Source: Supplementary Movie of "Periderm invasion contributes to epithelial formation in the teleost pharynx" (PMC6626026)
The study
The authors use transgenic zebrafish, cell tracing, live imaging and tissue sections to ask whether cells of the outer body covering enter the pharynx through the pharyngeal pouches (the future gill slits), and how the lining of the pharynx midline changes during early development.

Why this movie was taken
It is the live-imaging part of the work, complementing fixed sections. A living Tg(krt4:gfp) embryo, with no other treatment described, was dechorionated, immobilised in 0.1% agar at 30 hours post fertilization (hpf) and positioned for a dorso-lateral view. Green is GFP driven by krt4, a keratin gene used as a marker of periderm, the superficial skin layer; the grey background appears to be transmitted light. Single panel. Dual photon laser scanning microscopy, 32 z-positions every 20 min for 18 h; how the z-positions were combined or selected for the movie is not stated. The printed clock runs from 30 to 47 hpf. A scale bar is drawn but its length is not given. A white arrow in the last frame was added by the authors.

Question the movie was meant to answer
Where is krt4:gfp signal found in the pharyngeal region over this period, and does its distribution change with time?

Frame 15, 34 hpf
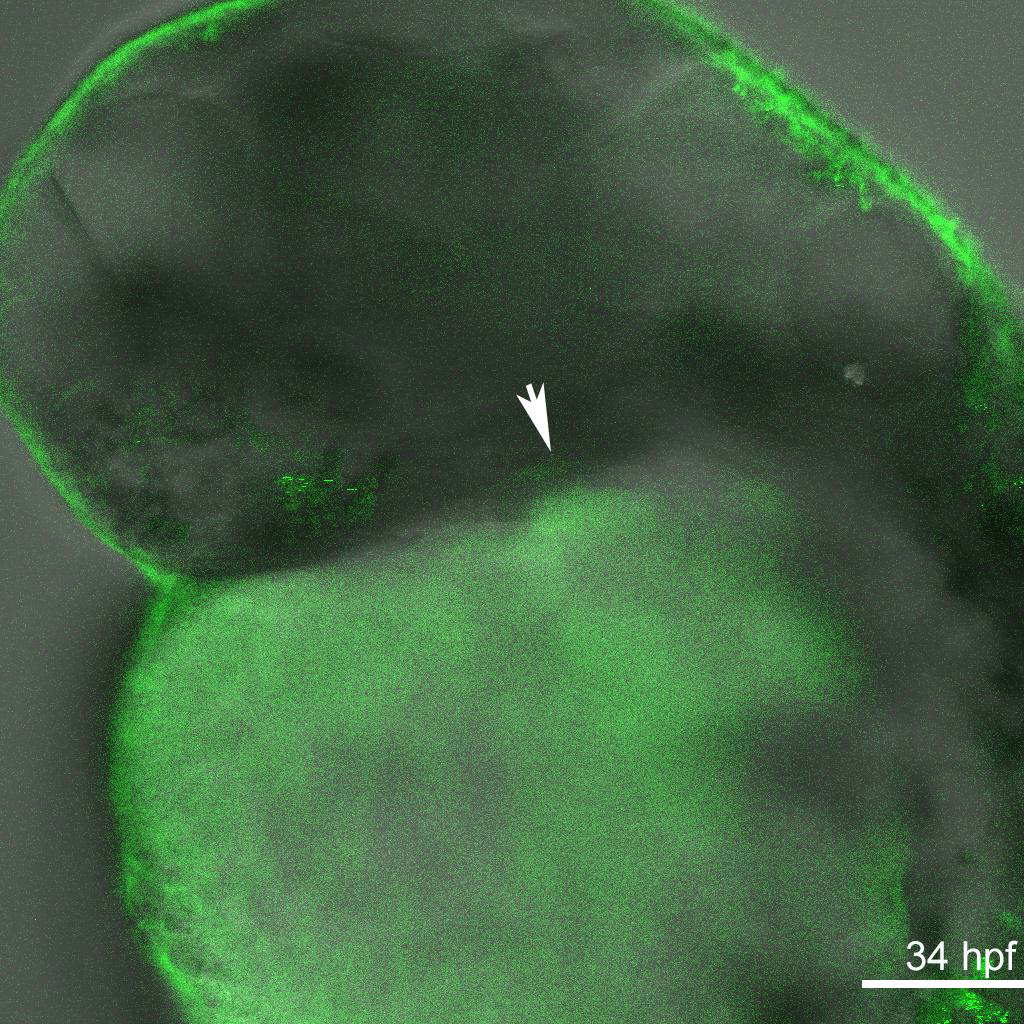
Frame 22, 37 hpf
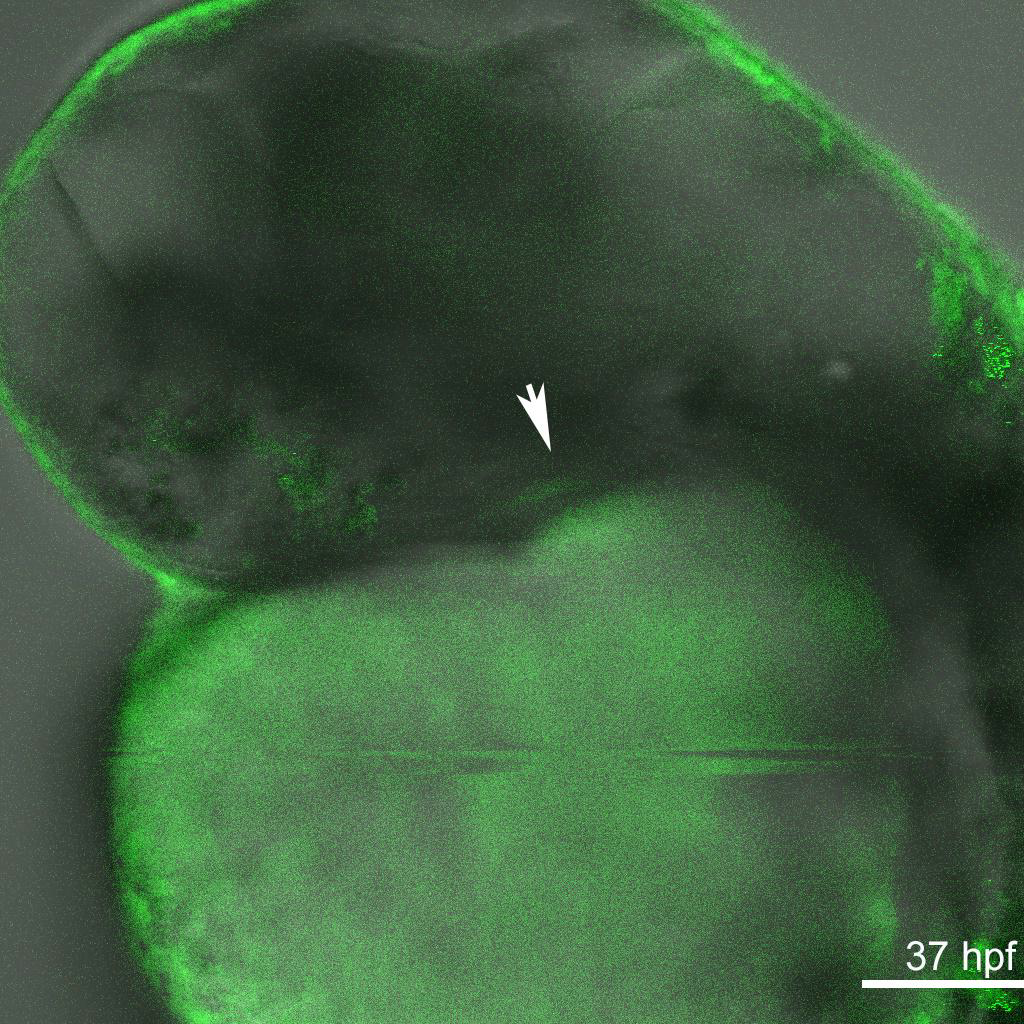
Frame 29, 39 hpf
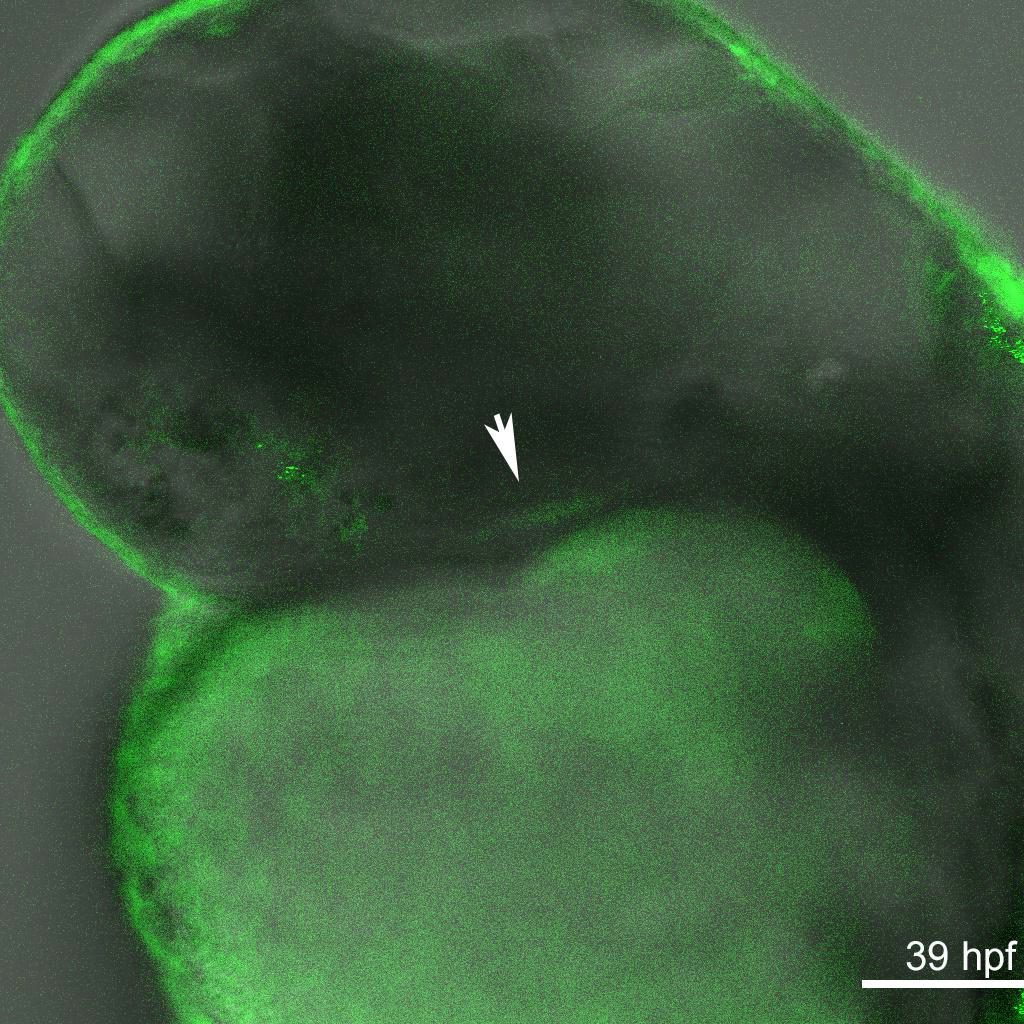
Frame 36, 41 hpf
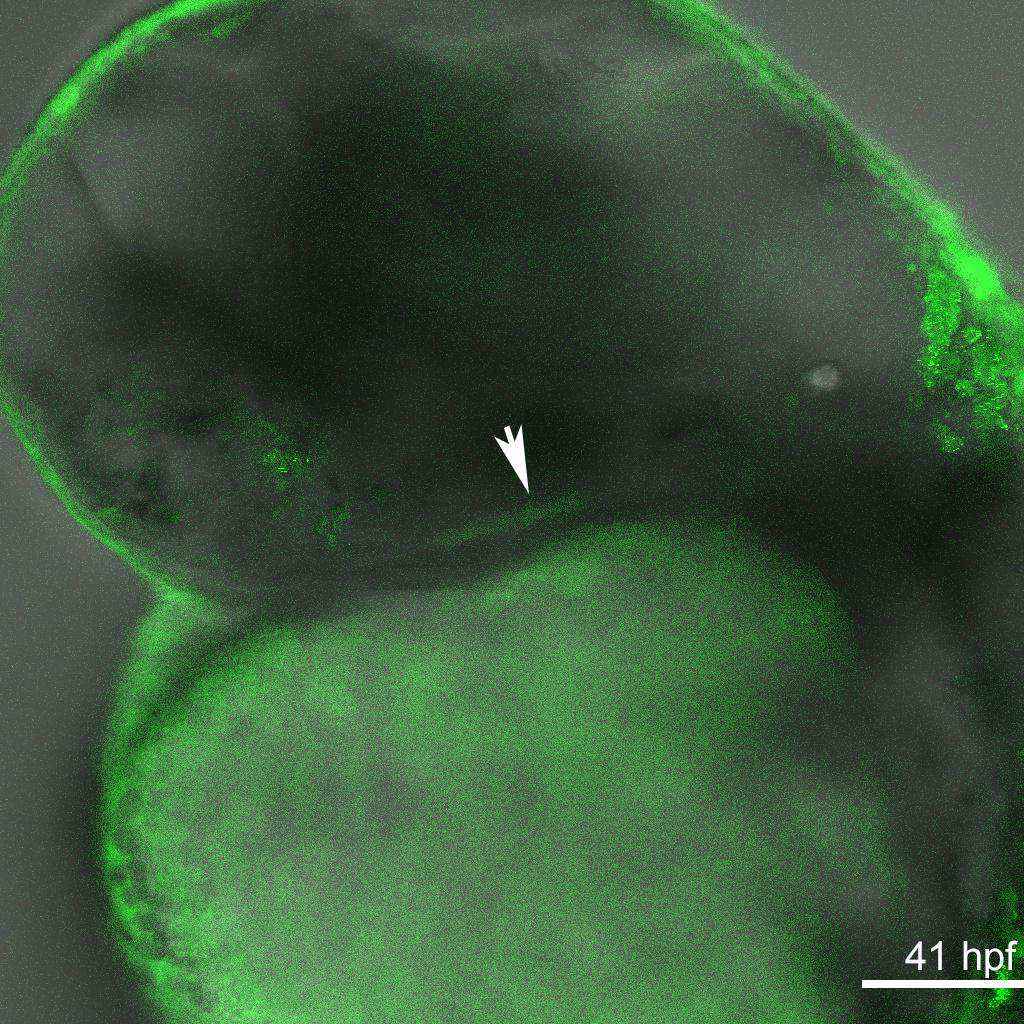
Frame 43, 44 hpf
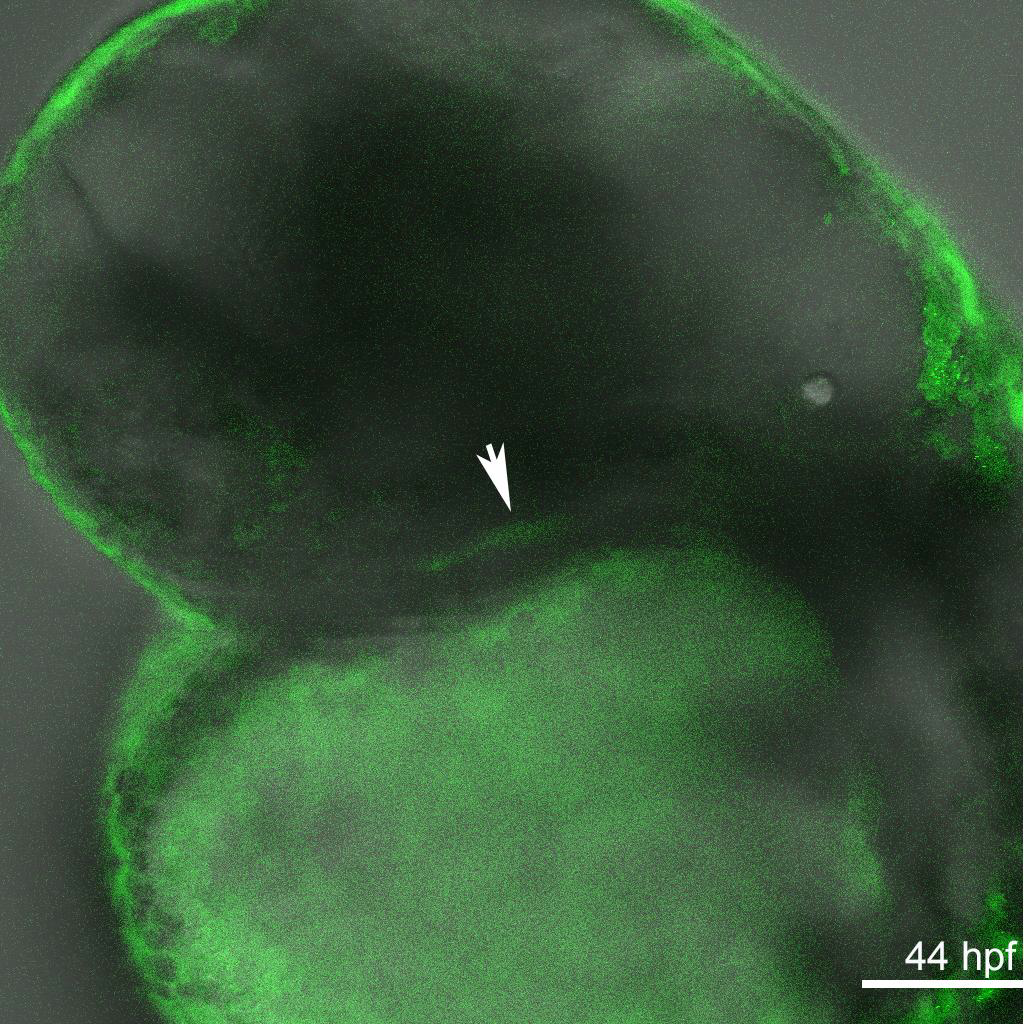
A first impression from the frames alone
Krt4 signal first appears as an isolated internal patch in mid-pharynx, then becomes a sheet-like line with no visible link to the periderm. Seen: no distinct internal structure at 30 hpf, a weak recurring patch at about 33-34 hpf, a streak by 37-39 hpf, and a nearly unbroken arch at 47 hpf. The front end never joins the covering at the head-yolk fold. Known: pouches meet surface ectoderm laterally, whereas the mouth is at the front. Inference: an internal start away from the mouth fits lateral entry through a pouch, with the midline plane catching cells only once they arrive. Endodermal krt4 activation would look the same, and an oblique link could lie out of plane.

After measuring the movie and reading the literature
Throat lining glows from inside, not from skin
In the one zebrafish embryo filmed, a skin-type marker lights up as an isolated patch deep in the future throat and lengthens into a sheet that never joins the skin in front of it in the plane shown; the source paper already reports this and argues that these cells do not come in from the skin.

The lining of the fish throat touches water, so a natural idea is that outer skin cells crawl in through the future gill slits. The first reader saw a krt4 (skin-marker) line form deep in the head, apart from the skin, and took this as fitting lateral entry. The decisive tests, reslicing the full stacks and lineage labelling, cannot be run on this single-plane movie of one embryo.

The line is real. A ridge with darker tissue on both sides is found in 37 of 52 distinct frames, including every frame from 17 (about 35 hpf) to 53. Its length rises from a median of 60 to 175 px, with jumps from focus. In all 37 frames it is detached from the skin at the head-yolk fold: ridge contrast in the gap is 0.2-2.6 (median), against 7-32 on the streak. Single gap points reach 11.4 but form no track. In frame 53 the same measure detects the skin at the fold. So isolation from the front covering holds in this plane; lateral isolation is untested.

The late onset does not hold. Excess green sits above the yolk edge at the same place from about frame 3 (8.6-10.8, most flanks 0-5); frames 1-2 do not stand out. The patch lies against bright yolk and later separates from it, so part of its 'first appearance' is unmasking. The paper agrees: removing periderm at 26 hpf uncovers an internal krt4 structure, and a section shows a midline band (Fig 3D,E). Fig S3D marks the site at 30 hpf.

The lateral-entry reading is not supported, on the paper's evidence. Dye-labelled periderm is outside at 30 hpf, part way into pouch 2 at 36 hpf and still off the midline at 56 hpf (Fig 1E-G). Midline cells are separate from it at 38 hpf, meet it by about 40 hpf, keep a sharp boundary and lack the AE1/AE3 signal of periderm. Founder lineage, and whether the cells migrate or switch on krt4 locally, stay open; the authors prefer migration and say two-photon imaging could not decide.

All this is in the source paper, which uses this recording to show midline krt4 cells. The movie's caption misleads: it says periderm invades through pouch 2 and gives an orientation that contradicts Fig S3A. No open paper overturning the account was found.

A small leftover is that the front end nears the fold (342 to 238 px), confounded by head shape change. Verdict: a true sight, dated too late and given the wrong origin, already reported.

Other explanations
1. Periderm entering laterally through pouch 2 and reaching the midline (first reader), about 4%. For: an oblique link could lie out of plane; pouch 2 invasion starts at about 32 hpf, near the visible onset; the movie's caption says 'showing invasion of periderm cells via P2'. Against: internal cells at 26 hpf and dye tracing. S1 shows a lateral bridge from 40 hpf, read by the authors as two populations meeting.
2. Local krt4 activation in endoderm: not a rival on entry but on how the cells arise and spread; not excluded, about 35-40%. For: later sox17 overlap (Fig 4K-M). Against, from the authors: krt4+ cells only where there are more than two layers, no suitably oriented mitoses.
3. Entry from the mouth, about 2%. Against: no continuous ridge between fold and streak in 37 of 37 frames, in this plane; traced periderm stops in the stomodeum (Fig 1H).
4. Yolk glare or focus artefact as the whole signal, about 3%. Against: two-sided ridge in every frame from 17 to 53. Glare does help explain why the onset looks late.

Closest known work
PMC6626026 (opened; source): same recording, structure and conclusion that it is internal; differs from the first reader by giving the cells an origin separate from skin periderm and a start at or before 26 hpf. Nothing substantial is left as new.
PMC4667901 (passages opened): Krt4 in situ in a squamous epithelium of the zebrafish upper digestive tract, from 5 dpf, called endodermal by its authors. Same marker, neighbouring organ; much later, no onset or link to skin.
PMC13514349 (searched inside for 'zebrafish' and 'periderm', no match): review of the oral ecto-endodermal boundary.
PMC6392332 and PMC7774891 (abstracts only): pouch progenitors; periderm and oral epithelium genes. Earlier krt4 reports in the pharynx (source refs 19, 21-23) are known to me only through its discussion.

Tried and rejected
Connected-component segmentation failed while the patch touches yolk. Column-wise peak search caught the yolk edge. The first ridge chain still took the yolk edge in frames 14-16, 18, 22 and 23; the version in a check rejects bright, wrongly sloped chains and recovers frames 15, 18, 22 and 23. A true absence of signal before frame 11 was tested and came out against it from about frame 3. A continuous track to the front covering was tested in 37 frames and not found. Searches for later lineage work overturning the paper found none, within open papers only.

